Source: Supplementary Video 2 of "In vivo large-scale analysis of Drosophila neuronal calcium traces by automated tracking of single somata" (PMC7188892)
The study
The authors image the mushroom body cell body layer of living adult female Drosophila in 3D by spinning-disk confocal, track single cell bodies automatically, and compare odour responses after different training.

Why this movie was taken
It shows example flies from two training groups, imaged about 24 h after training. Top row: three unpaired controls (odour and electric shock given at separate times). Bottom row: three paired flies (odour given with shock). VT-GAL4 drives GCaMP6f (calcium sensor, brighter when calcium rises) and nuclear NLS-mCherry in the Kenyon cells. Green is the volume-rendered GCaMP signal; coloured spheres are tracked neurons, located from the nuclear marker (the meaning of individual colours is not stated). Each panel prints a fly ID and frame number, 70 to 99; stacks were acquired every 0.9 s. Octanol starts at frame 90, when 'OCT' appears at the top right of each row. No scale bar; acquired stacks were about 41 x 83 x 67.5 µm.

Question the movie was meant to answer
Does the calcium signal in the cell body layer change around the odour stimulus, where, and does this differ between the two groups?

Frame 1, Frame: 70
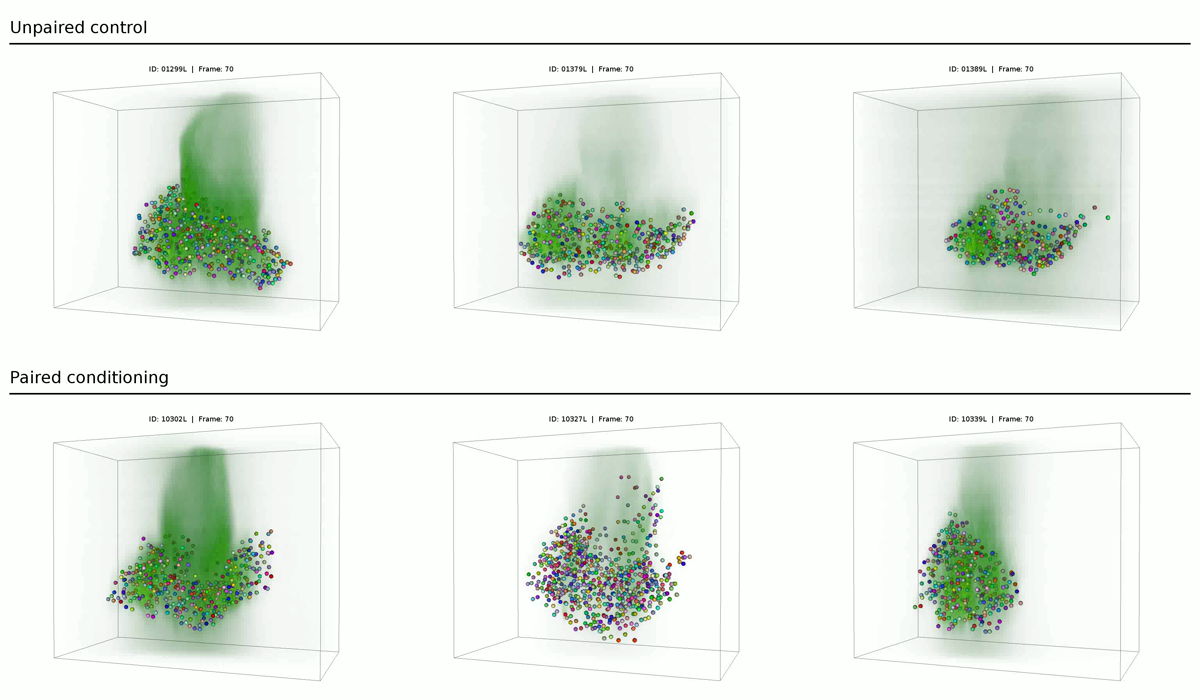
Kenyon cells, the intrinsic neurons of the mushroom body, sit here at rest in six living flies, about 18 s before octanol. Their somata form a cortex around the calyx, where their dendrites receive cholinergic input from olfactory projection neurons. The tracked nuclei mark this cortex as a curved or clustered layer of hundreds of cells. The smoother GCaMP-bright column adjoining it holds almost no nuclei in most flies, so it is probably calyx neuropil, perhaps stretched by axial blur.

From other work, an odour fires only a sparse subset of Kenyon cells, kept sparse by feedback inhibition from the APL neuron. Spiking opens calcium channels, and GCaMP6f reports the rise. Pairing odour with shock lets dopamine coincide with Kenyon cell calcium in the lobes, engaging cAMP signalling that changes output synapses. The experiment asks whether, a day later, this training also alters responses at the somata.

Without odour, GCaMP already glows in somata and column, reflecting resting calcium plus the amount of sensor. The signal is strong in 01299L and 10302L but faint in 10327L. Because this varies within both groups, expression level, imaging depth or display scaling could explain it, and a single frame shows neither activity nor a training effect. Each fly must serve as its own baseline.

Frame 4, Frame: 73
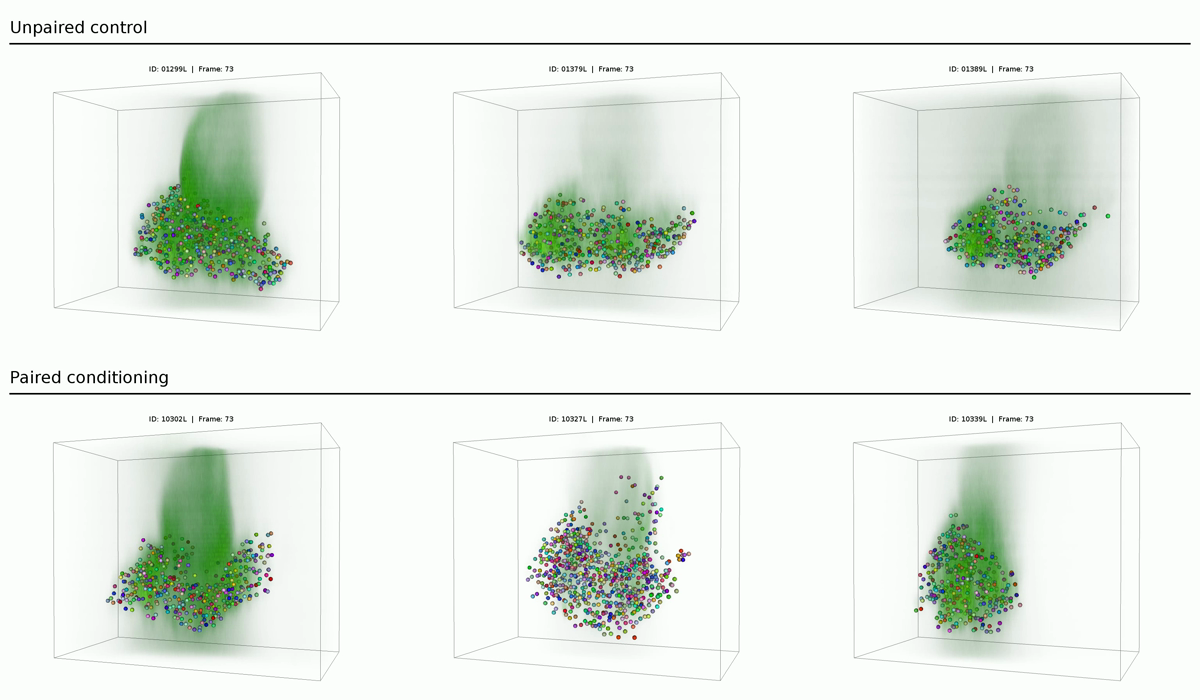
The Kenyon cells stay at rest over these 2.7 s, with octanol still about 15 s away. In all six flies, GCaMP in the soma layer and in the adjoining column holds its level and pattern, with no change larger than frame-to-frame flicker, and the tracked nuclei keep their arrangement. The differences in brightness between flies persist too, so they are standing properties of each preparation rather than passing calcium events.

A flat baseline fits what is known from recordings elsewhere: Kenyon cells sit well below spike threshold, fire very little without odour, and need several projection neuron inputs arriving together. Quiet here does not mean silent, though. A single spike adds little somatic calcium, and a brief rise in a few cells could be lost between stacks 0.9 s apart or hidden in the volume rendering. Neither training group shows a visible change in spontaneous activity so far.

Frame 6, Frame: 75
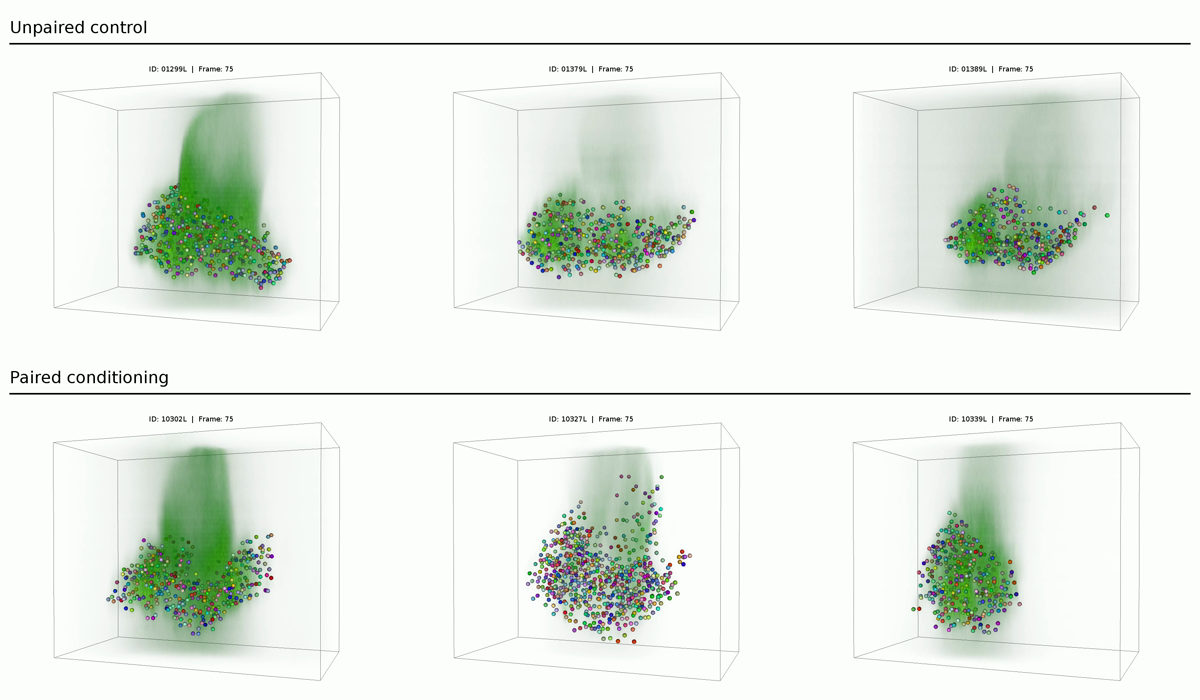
The Kenyon cells remain at rest across these 1.8 s, about 13.5 s before octanol, and neither training group departs from its baseline. GCaMP in the column of paired fly 10327L looks marginally stronger at the end, but the difference is within frame-to-frame flicker and its soma layer does not brighten with it, so I would not read it as a calcium event.

The tracked nuclei keep their arrangement apart from slight shifts, probably small brain movements or tracking jitter. That stability matters because a soma moving relative to the bright neuropil could mimic a calcium change.

The lack of any coordinated rise argues against strong, population-wide spontaneous activity in this window. It fits the high spike threshold and sparse firing known from other recordings, though isolated spikes in single cells would not show at this scale.

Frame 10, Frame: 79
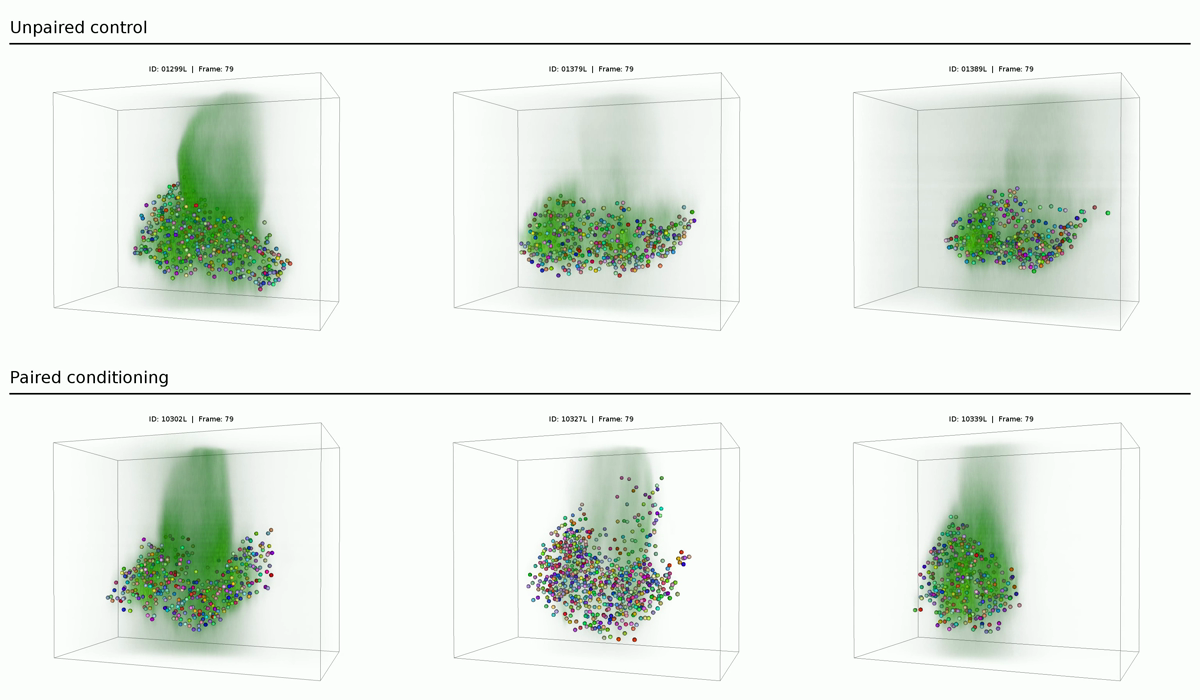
Most Kenyon cell populations stay at rest over these 3.6 s, with octanol about 10 s away, but the column shifts in two flies. In unpaired fly 01299L it does not simply fade. GCaMP falls by somewhat under a tenth in the part next to the somata, while the upper margin and interior strengthen and the margin bows outward. A redistribution like this looks like tissue moving through the imaged volume rather than a fall in dendritic calcium. In what appears to be the same fly (printed 01229L) in a companion recording, the calcium-independent nuclear marker at the top of the soma layer rises and falls with the column, which supports movement.

In paired fly 10339L the column brightens over two stacks and starts to ease in the last, without a clear burst among its somata. Weak projection neuron input to the dendrites could do this, but so could the same kind of movement.

A column change in single flies without odour says nothing about training, and it shows that column brightness alone is a poor measure of calcium.

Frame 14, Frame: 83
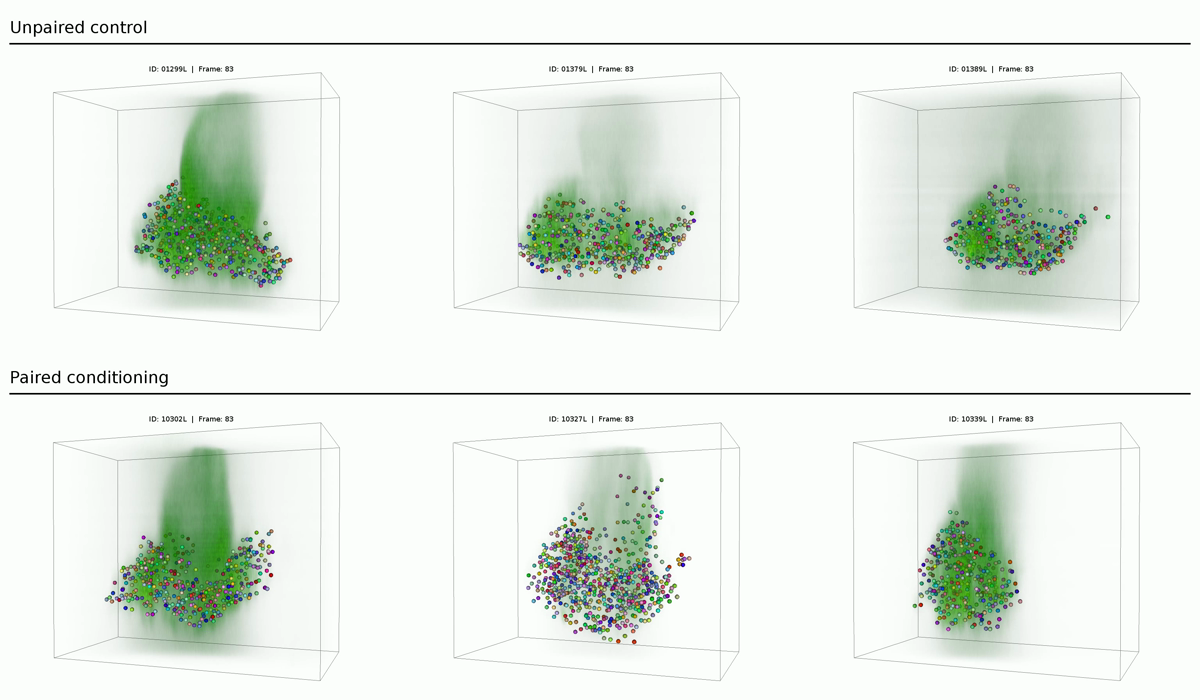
The Kenyon cells stay near rest over these 3.6 s, about 6 s before octanol, with no coordinated calcium rise among the somata, while two columns keep shifting. In unpaired fly 01299L, GCaMP dims along much of the column until frame 82 and starts to recover at 83. A dip that turns round within a few stacks fits slow tissue movement better than a sustained fall in dendritic calcium, and the soma layer changes little.

In paired fly 10339L the column returns to its earlier level and then steps up at frame 83, with a smaller gain in its soma layer. This is its second brightening without odour, so it could be spontaneous projection neuron drive on the dendrites or the calyx riding in and out of the imaged volume; a single view of GCaMP cannot separate them.

In unpaired fly 01389L the tracked nuclei shift slightly without a clear GCaMP change, so small tissue movement or tracking error is likelier than activity. Both flies with unstable columns will need a column rise at octanol larger than these swings. The two training groups still do not separate.

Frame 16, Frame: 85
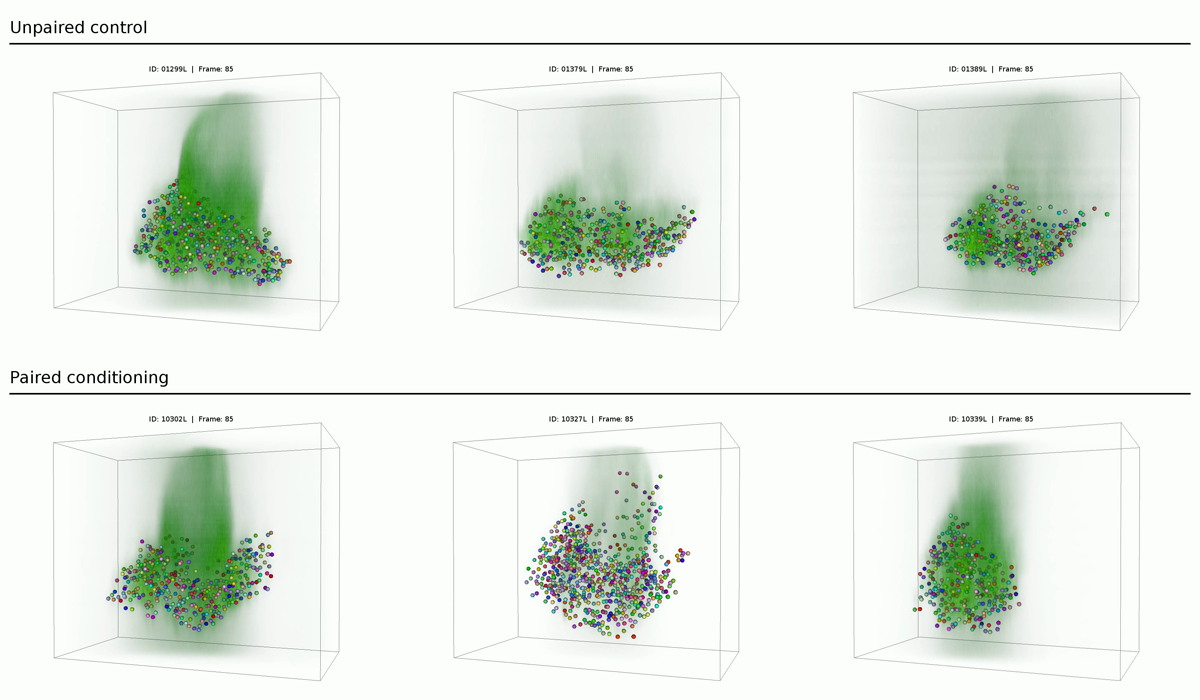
The Kenyon cells stay near rest over these 1.8 s, about 4.5 s before octanol, without bursts in tracked somata, but paired fly 10339L shows a sustained column rise. GCaMP there climbs to roughly 30% above its level at frames 80 to 82, and its soma layer gains a little too. Projection neuron input could depolarise the dendrites without making many somata spike, but repeated swings of similar size in this fly make movement through the imaged volume at least as likely.

Unpaired fly 01299L also recovers: the part of its column next to the somata brightens again, so its earlier dimming was a swing, not a new baseline.

In paired fly 10327L the tracked nuclei shift together by a small amount while keeping their arrangement, so the tissue probably moved slightly as a block, as brains in living flies do with breathing, muscle contraction or gut movement. Its column looks a little paler by the end, which the shift explains at least as well as a fall in dendritic calcium. Neither group shows soma activity building before the odour, and a rise within tracked somata will be more convincing than one in a column.

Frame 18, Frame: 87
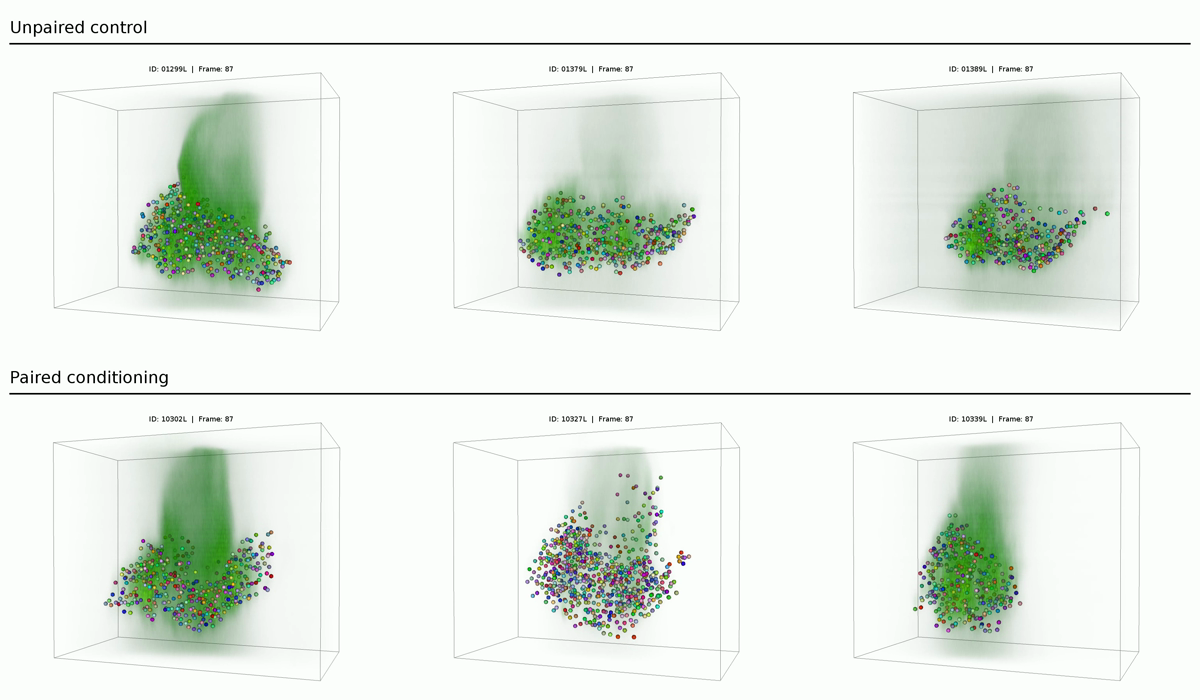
The Kenyon cells remain near rest in this 1.8 s, about 2.7 s before octanol, although a patch of somata in paired fly 10302L looks stronger step by step. Most of that change is a recovery. GCaMP in the patch started from a low point at frame 85 and ends at, or only marginally above, its earlier pre-odour range. In a companion recording of this fly the calcium-independent nuclear marker dips at frame 85 and regains about 6% by frame 87, so focus or movement explains much of the brightening. A little spontaneous firing in a few neighbours cannot be excluded, but the evidence for it is weak.

The columns of unpaired 01299L and paired 10339L turn downward again after their recent rises, without a matching change in their somata. Slow swings that reverse before any odour fit tissue movement better than steady changes in dendritic calcium.

The other flies stay within their earlier range. Nothing here can be an octanol response, and the groups do not separate.

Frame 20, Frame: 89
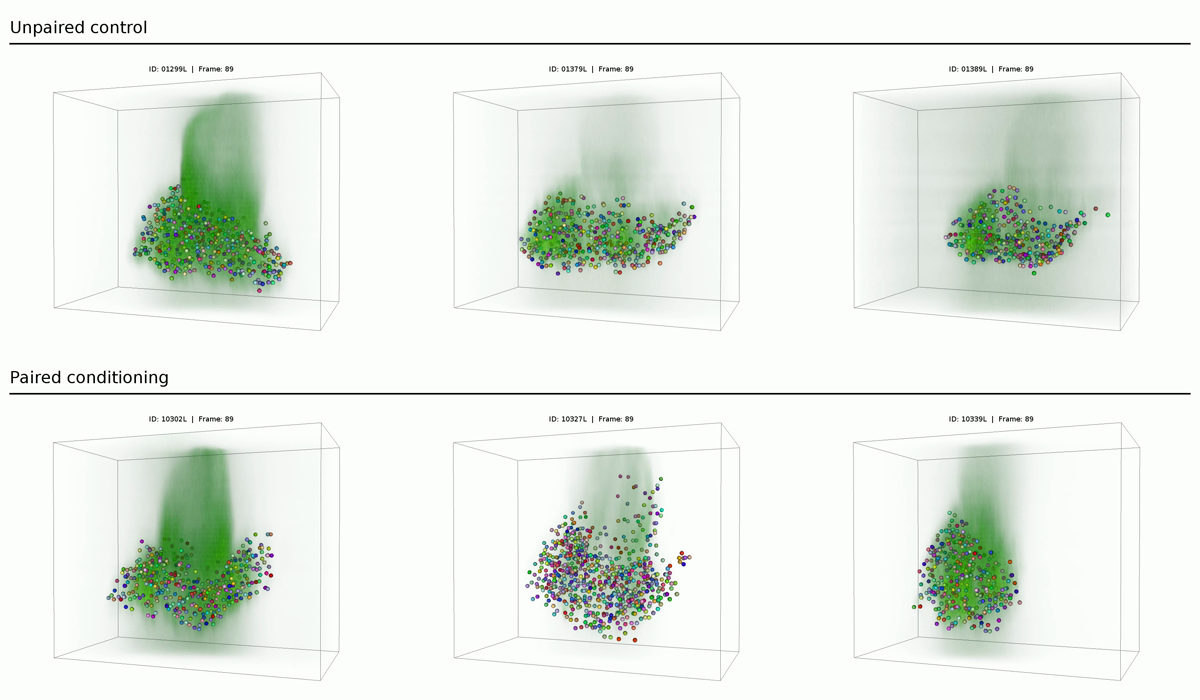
The Kenyon cells reach the last stack before octanol, 0.9 s away, without a coordinated calcium rise in either group. In paired fly 10302L the soma patch slips back toward its usual level. Because its brightening was small and shared with the nuclear marker, this return need not mean that any cells stopped firing. Its column barely changes, and the present stack is a fair pre-odour reference.

In paired 10339L the column falls back most of the way from its high point, which completes a rise and fall of several seconds without odour. Unpaired 01299L's lower column recovers slightly after its trough. Both flies therefore enter the odour period with columns that wander, so their somata are the safer readout.

In unpaired fly 01389L the tracked nuclei shift and return within two stacks without a lasting GCaMP change, consistent with brief brain movement or tracking error. The other flies stay within their earlier range.

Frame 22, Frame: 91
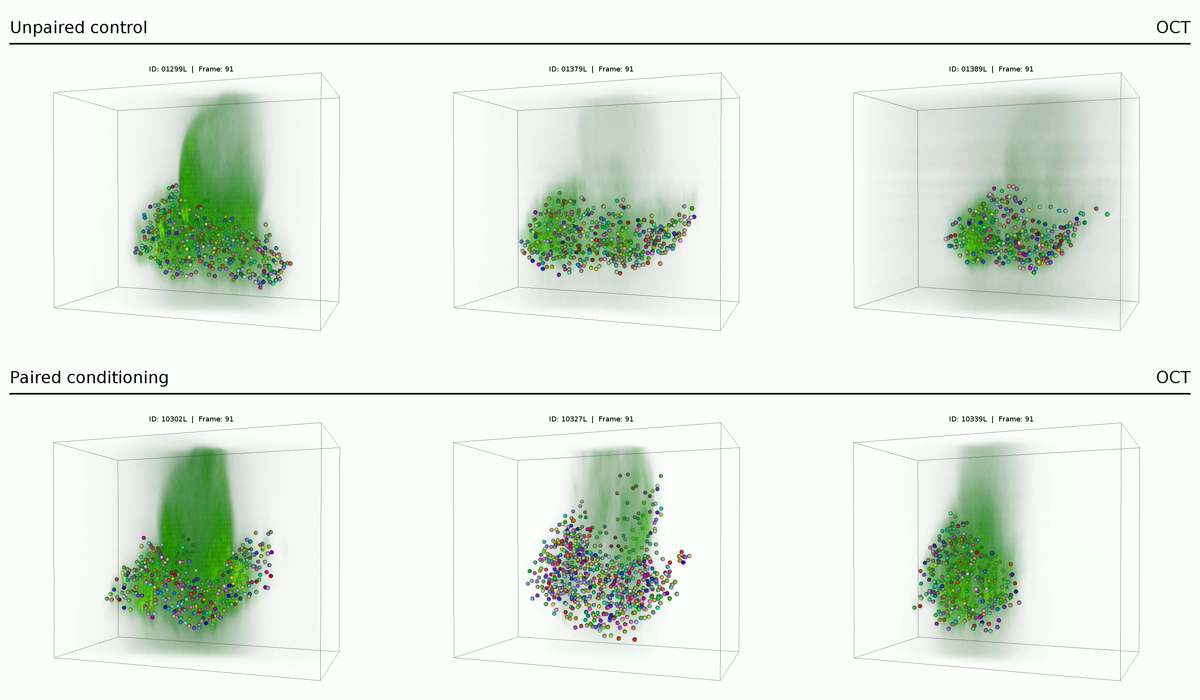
Kenyon cells in both training groups begin to respond to octanol. The first stack with odour looks like baseline, but one stack later GCaMP rises together in several flies. The lag of up to about 0.9 s, as fine as this sampling can resolve, probably combines odour travel to the antenna, transmission through projection neurons and the sensor's rise time.

In paired fly 10302L and unpaired fly 01299L, the column strengthens beyond its pre-odour swings while discrete patches of soma layer light up, on both flanks in 10302L. Patchy somatic brightening beside a broader column rise fits many dendrites receiving projection neuron input but only some cells spiking, as known from other recordings. Paired fly 10327L brightens mainly as streaks in its column, especially along the nucleus-lined margin, with its somata still near rest. In paired 10339L a distinct streak of somata lights up; its column rises too, but no higher than it swung before the odour. Unpaired 01379L and 01389L gain at most slightly in the column and not yet in their somata.

In a companion recording the nuclear marker of 10302L stays steady through this onset, so focus drift does not explain it. Strong and weak responders occur in both groups, so no training difference is evident yet.

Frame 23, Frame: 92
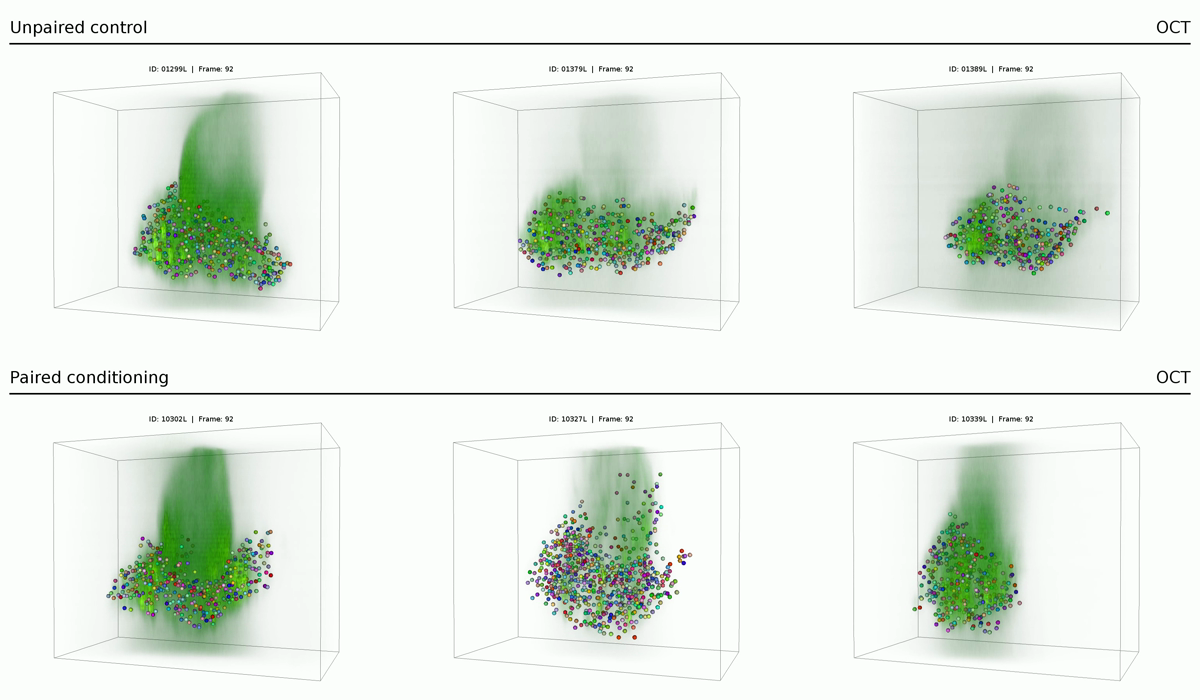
The Kenyon cell response to octanol moves from column to somata about 1.8 s after odour onset. GCaMP holds or climbs in restricted soma patches of all six flies while the column signal eases in 01299L, 10302L and 10327L. Unpaired fly 01299L shows this best: several streaks strengthen among tracked somata on one flank, while the column margin and the bright spot where it meets the soma layer fade. In paired 10327L, whose somata were near rest, streaks now appear among the nuclei in the middle of the layer as its column starts to dim. Unpaired 01379L brightens strongly in one flank cluster and 01389L weakly, both one stack later than the first responders.

In paired 10302L both flank patches strengthen, although a few somata at the outer edge of one flank are already fading. The streak in paired 10339L persists.

Projection neuron firing typically peaks at odour onset and then adapts, and APL feedback inhibition keeps Kenyon cell responses sparse [PMC7541083], so dendritic drive has probably begun to fall. Somatic calcium could lag because it rises and clears more slowly. One interval in a few flies cannot establish a group difference.

